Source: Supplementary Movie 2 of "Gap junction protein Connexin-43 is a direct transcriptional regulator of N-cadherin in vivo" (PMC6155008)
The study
The authors work on the cephalic neural crest of Xenopus laevis embryos, a cell population that migrates. They use antisense morpholinos (MO) to knock down the gap junction protein Connexin 43 (Cx43) and test what it does in these cells.

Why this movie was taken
It is the single-cell motility assay. Neural crest is dissected from embryos, briefly dissociated into single cells in calcium- and magnesium-free medium, cultured on a fibronectin-coated dish and filmed by time-lapse. Left panel, labelled CTLMO: cells with control morpholino, membrane-GFP shown in cyan. Right panel, labelled Cx43MO: cells with Cx43 morpholino, membrane-GFP shown in yellow. Magenta is nuclear mCherry in both. The thin coloured lines are tracks of individual cells, added by the authors; line colour only tells tracks apart. 10x objective, 5 min between frames, 28 frames in the file; no clock or scale bar is visible in the frames supplied.

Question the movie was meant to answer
How do isolated neural crest cells move with control morpholino and with Cx43 morpholino, and do the two groups differ in their motility?

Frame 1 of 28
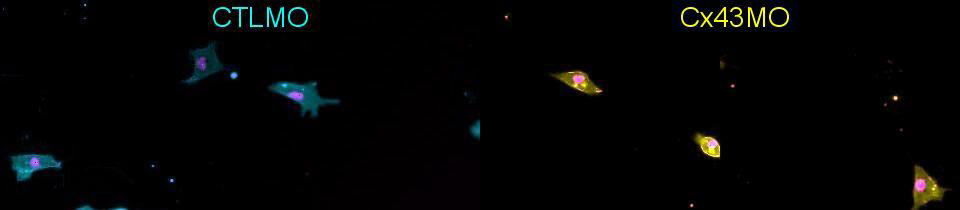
Cephalic neural crest cells are mesenchymal migrants, and here they have been separated so that each must crawl alone on fibronectin. From other work, integrins grip the fibronectin, Rac-driven actin assembly pushes protrusions forward, and Rho-driven myosin contraction pulls up the rear. In a cluster, N-cadherin contacts suppress Rac1 locally and bias protrusions outward, whereas single crest cells make many small, unstable protrusions in all directions (PMC2913244). Isolation largely removes that contact input, along with any gap junction coupling between neighbours, so a motility difference after Cx43 knockdown would point to a role within the single cell, such as hemichannels or the protein's cytoplasmic tail. In mouse crest explants, Cx43 lacking its tubulin-binding domain lowered directionality without changing speed (PMC3194834), so both need watching.

The cells have already attached, and most have spread. Membrane-GFP shows the control cells as thin, angular sheets around an mCherry-labelled nucleus; the enlarged one extends several blunt processes, one of them long, while its opposite end tapers. It is adherent and probably exploring, but a still image cannot say which end leads. Among the Cx43MO cells, one is spindle-shaped and one is broad and spread. A third, with bright membrane signal, is cut off by a seam where two fields meet, so its full shape is unknown. Knockdown therefore does not prevent attachment or spreading. The cells in view do not touch and no tracks exist yet, so motility remains untested.

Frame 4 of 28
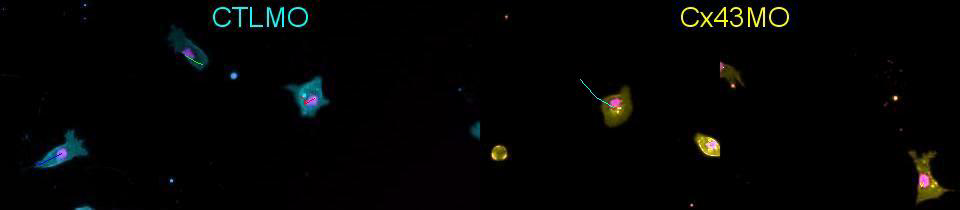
Cells in both groups are now crawling, so Cx43 knockdown does not abolish polarity or locomotion. The fastest is the Cx43MO spindle cell: it spreads a broad, smooth lamella from one end while its opposite process retracts, and its nucleus advances nearly a cell length in 15 minutes. Actin assembly at a single dominant front probably drives this, with myosin contraction retracting the rear. The other well-spread Cx43MO cell reshapes its protrusions but barely moves.

Two control cells also polarise; the one with a fan-shaped front and tapering tail carries its nucleus about half a cell length, the other about a third. The third control cell withdraws its long process and becomes star-shaped. Its nucleus shifts mostly in the first five minutes, toward the side it had been extending, and then slows, as if competing protrusions now pull it several ways.

The variation within each group still prevents a comparison. The round Cx43MO cell that appears, vanishes and reappears elsewhere is probably drifting unattached. The bright Cx43MO cell at the seam keeps its nucleus in place. Beyond the seam another Cx43MO cell is only now bringing its nucleus into view, behind a ragged front.

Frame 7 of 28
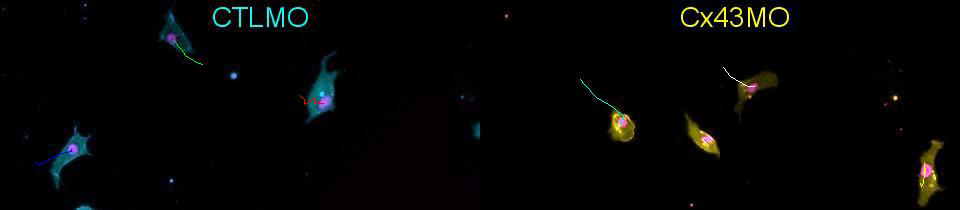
Isolated crest cells keep losing and rebuilding their fronts, and in this interval polarity proves transient in both groups. The Cx43MO leader swings its lamella to a new side and advances for about ten more minutes, then withdraws it; its nucleus stops, and the cell compacts with a bright, lobed membrane outline. Actomyosin contraction probably now outweighs protrusion and adhesion, possibly with blebbing. In other work, single Xenopus crest cells alternate runs with tumbles, in which protrusions collapse and the cell nearly stops (PMC2913244), and this looks like such a collapse. Early mitotic rounding or damage remains possible.

Another Cx43MO cell, now trackable beyond the seam, takes over as fastest: it spreads a broad front, trails a thin process and carries its nucleus over half a cell length. The other two elongate but move less.

The upper control cell makes its fastest advance yet behind a fan-shaped front, then slows as that front narrows into a thin process. The lower control cell slows sooner, as its front narrows and a competing process grows at its opposite end. The star-shaped control cell finally elongates, yet its nucleus shifts mostly sideways. Pauses and runs occur in both groups, so no motility difference is evident yet.

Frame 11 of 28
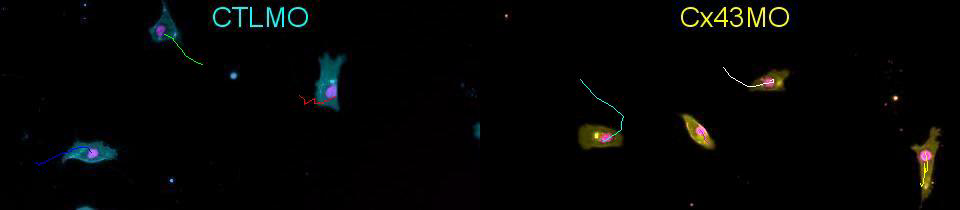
Losing a front proves reversible, and cells use it to steer. The compacted Cx43MO cell begins to respread within five minutes, becomes nearly disc-shaped by ten, then concentrates its lamella on one side and elongates, its nucleus following on a sharply turned path. This recovery argues against the mitotic rounding or damage considered earlier. Probably contraction erased the old polarity and actin assembly then settled at a new edge; whether Rac1 marks that edge is uncertain, because most single crest cells showed no polarised Rac1 activity in other work (PMC2913244). A bright membrane-GFP spot, perhaps Golgi or endosomes, lies on the new front's side of the nucleus from early on, so it may help orient the cell or simply follow its polarity.

The lower control cell resolves its competing processes similarly: a broad lamella forms, the other processes retract, and the nucleus advances. The other two control cells move more modestly, by about a quarter of a cell length, and the central Cx43MO cell by about a fifth. The second fast Cx43MO cell extends a thin leading process, then withdraws it and stalls, while the rightmost one advances late. Net displacements overlap between groups, so no motility difference is evident.

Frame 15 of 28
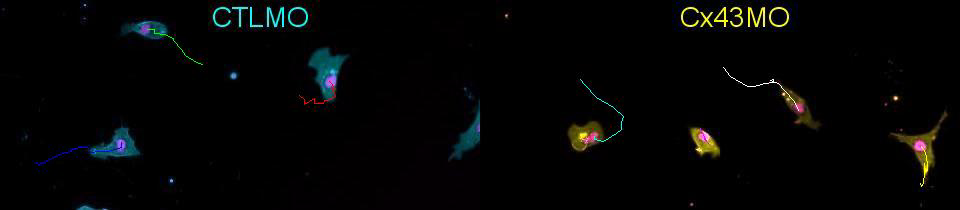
Whether a front drives travel here depends on its dominance over rival protrusions. The lower control cell's forked leading process fills into a broad lamella, its rear narrows, and its nucleus runs forward for about ten minutes. A side protrusion then grows and the nucleus turns toward it, so the run pauses. The other two control cells advance modestly late in the interval as each broadens a front, and a fourth control cell pushes a lamella into view at the panel edge.

The second fast Cx43MO cell escapes its stall by briefly becoming multipolar, then elongating along a new diagonal and making the longest run here. The rightmost Cx43MO cell instead splits its front into two processes while keeping its tail; its nucleus stops after an early advance, probably held by opposing traction. The former leader withdraws its new lamella, stalls and compacts into lobes again, although the membrane-GFP spot lay on that side; the spot is therefore not sufficient to sustain a front. The central cell withdraws one tip and a new, bright protrusion breaks out from its flank, so it is starting to reorient, with little travel yet; its other end crosses the seam, so its full length is unknown.

Both groups still run, stall and turn, without a clear motility difference.

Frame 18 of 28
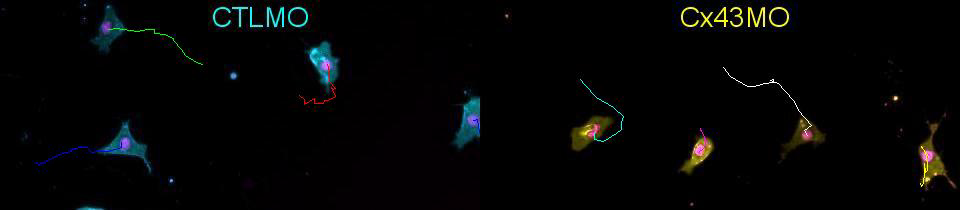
Isolated crest cells change roles again: the upper control cell now runs fastest, while the second Cx43MO cell finishes its long run. The upper control cell pulls its long rear in behind the nucleus, which travels most of a cell length in about ten minutes, probably by myosin-driven retraction toward an anchored front. It then slows as protrusions spread across its path.

Tripolar shape accompanies slowing in both groups: the lower control cell hardly moves while three processes persist, and the fast Cx43MO cell travels about half a cell length in ten minutes, then slows and turns as it broadens into a triangle. The third control cell's front collapses to a thin, probably retraction, fibre, with bright membrane patches suggesting folding or ruffling, yet its nucleus still edges forward.

The rightmost Cx43MO cell reverses: its forked front shrinks, its former rear spreads, and its nucleus moves back. The central one withdraws its old end, turns toward the protrusion on its flank and advances over a third of a cell length, while the former leader respreads with little travel. At the panel edge, a rounded body now abuts the fourth control cell, so that cell is no longer contact-free. Knockdown cells can therefore still repolarise, with no consistent motility difference.

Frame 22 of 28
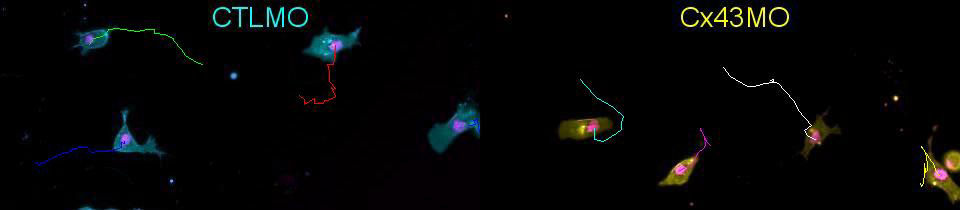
Single dominant fronts again separate running cells from stalled ones, and the roles pass on. The central Cx43MO cell, mostly slow until now, makes the longest run of the interval: it becomes a spindle with one leading end and a narrowing rear, and its nucleus advances just over half a cell length, fastest in the first five minutes. The rightmost Cx43MO cell travels almost as far in its reversed direction, behind a broad front and dragging a long tail, so its repolarisation held.

The lower control cell and the formerly fast Cx43MO cell stay multipolar and barely travel. The former Cx43MO leader elongates with the membrane-GFP spot facing its broader end, yet its nucleus stalls, so shape polarity alone does not ensure translocation.

The third control cell unfolds its bright membrane into a thin sheet, retracts its rear and extends opposing protrusions, advancing less than half a cell length. The upper control cell turns and narrows while covering about half. At the panel edge, the fourth control cell withdraws its protrusion while the rounded body lies over it, then spreads a broad lamella away from it and moves off; contact inhibition is possible but unproven. Motility still overlaps between groups.

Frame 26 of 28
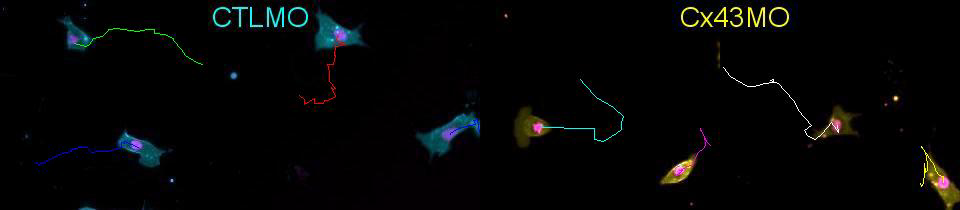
The former Cx43MO leader shows that an established front starts to carry the cell as its rear lets go. Over the first five minutes its lamella advances while its rear stays put and the nucleus barely shifts. The rear then retracts as the nucleus moves off, covering about a cell length in 15 minutes behind a lamella that fans out sideways. Rear adhesion probably caused the stall noted earlier, until myosin pulling or adhesion turnover released it, although both changes fall within one five-minute step, so which came first is unresolved. The membrane-GFP spot breaks up and fades during the run, so a compact spot is not needed to keep going, unless it simply left focus or dimmed because the cell flattened.

The lower control cell withdraws its upward process, ends its tripolar state and edges forward late. The formerly fast Cx43MO cell advances about half a cell length, then stalls as a triangle. The central Cx43MO cell stops after a brief tip extension. The rightmost one hardly moves, still trailing its tail, while a rounded Cx43MO body overlaps it for some ten minutes and leaves. The third control cell sprouts corners and shifts only about a fifth of a cell length, and the upper one slows while multipolar. Runs and stalls still occur in both groups, with no clear motility difference.

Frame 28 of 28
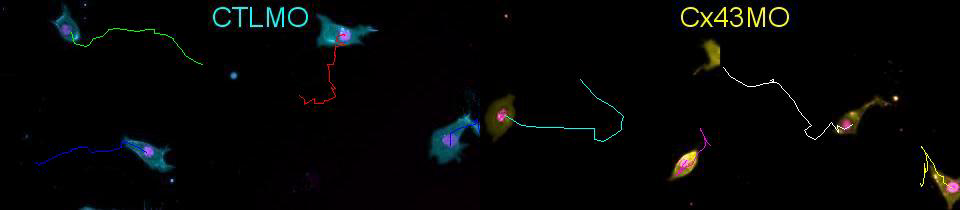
Detached from its old rear, the former Cx43MO leader now glides: its nucleus advances in both intervals behind a broad lamella, and the cell becomes a crescent wider than it is long before veering. Continuous actin-driven protrusion matched by rear retraction probably sustains this. The formerly fast Cx43MO cell instead sends out a long, thin process while its nucleus stops after a small advance, so protrusion again outpaces translocation. The central Cx43MO cell edges back toward its earlier path, and the rightmost one steps forward late.

Among controls, the upper cell turns and moves steadily. The lower one advances while its front brightens, probably by ruffling, then reopens. The third extends a spike without travelling, and the fourth, at the panel edge, widens its front while its rear stays attached.

By the end, both groups contain runs, stalls and turns. Among the seven cells tracked for most of the movie, the slowest and the fastest are both Cx43MO, with the controls between them. Cx43 is therefore probably not required for crest cells to polarise and crawl alone. The central and rightmost Cx43MO cells double back and end close to their starts, so their paths are the least straight, but another Cx43MO cell runs as straight as controls. So few cells, and an unshown knockdown level, cannot exclude modest changes in speed or persistence. Contact-dependent functions remain untested here.

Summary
Isolated cephalic crest cells crawl on fibronectin, mostly without contacts to guide them; a rounded body abuts one control cell and briefly overlaps one Cx43MO cell. Known crest biology suggests that Rac-driven actin assembly extends the front while myosin contraction and adhesion turnover release the rear. Membrane-GFP shows both groups attached and mostly spread at 0 min and crawling by 15 min.

Polarity then forms, fails and reforms, as in the runs and tumbles described for single crest cells (PMC2913244). One Cx43MO cell runs first, compacts by 30 min, respreads, and compacts again at about 65 min. By 70 min the lower control cell and a second Cx43MO cell have made long runs behind dominant fronts. By 80 min the upper control cell has run fastest, and by 85 min tripolar cells in both groups slow or stall, probably because opposing protrusions compete. The rightmost Cx43MO cell reverses, and the central one makes its main run by 105 min. From about 115 min the first Cx43MO runner frees its rear and travels behind a broad lamella until 135 min. Most cells thus alternate between runs, stalls and turns.

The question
Control and Cx43MO cells move in the same general way: both polarise, run, pause and turn. Nuclear speeds overlap, the slowest and fastest of seven well-tracked cells both being Cx43MO. The upper control cell and the second Cx43MO cell have similar, large net displacements. The one feature that leans is straightness: net displacement over path is about 0.5 to 0.8 in three controls, and about 0.7 in one Cx43MO cell but 0.2 to 0.4 in the other three, which turn sharply or double back. With so few cells this cannot be told from chance, and one of those three is no less straight than the controls' range if its path is measured from 20 min onward. It still deserves testing, because Cx43-null mouse fibroblasts lose directionality at a wound edge (PMC3194834). I see no consistent motility difference, so Cx43 is probably not needed for solitary crawling. In the companion chemotaxis movie, by contrast, a control explant advances onto an Sdf1 source while the Cx43MO explant stays compact and does not, so the defect appears in the group. This movie answers partly: movement is clear in frames 7, 15, 22 and 28, but about four tracked cells per group cannot exclude modest effects, and knockdown is not shown.

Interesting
First, rear release may limit speed. The first Cx43MO runner extends its lamella while its nucleus stalls, then travels as its rear retracts (frames 22 to 28). Confidence is moderate to low, from one case in which retraction and advance share a five-minute step. Faster imaging of paxillin and myosin, or locally inhibiting Rho kinase at the rear, would test this.

Second, that cell twice compacts into a lobed shape and respreads (frames 7 to 22). Contraction may reset polarity, perhaps with blebbing. The shape cycle is clear, but its cause, and any link to knockdown, is uncertain. Faster imaging of actin and myosin in many cells of both groups, with myosin inhibition and Cx43 rescue, could separate these.

Third, its bright membrane-GFP spot often lies on the front side of the nucleus, yet the front fails while the spot persists, and the run continues after it fades. The spot is brightest when the cell compacts and dims in both runs, so cell thickness may explain much of its change. It may be Golgi or endosomes that follow polarity. Confidence is low. Organelle markers, z-stacks and Golgi dispersal would test this.

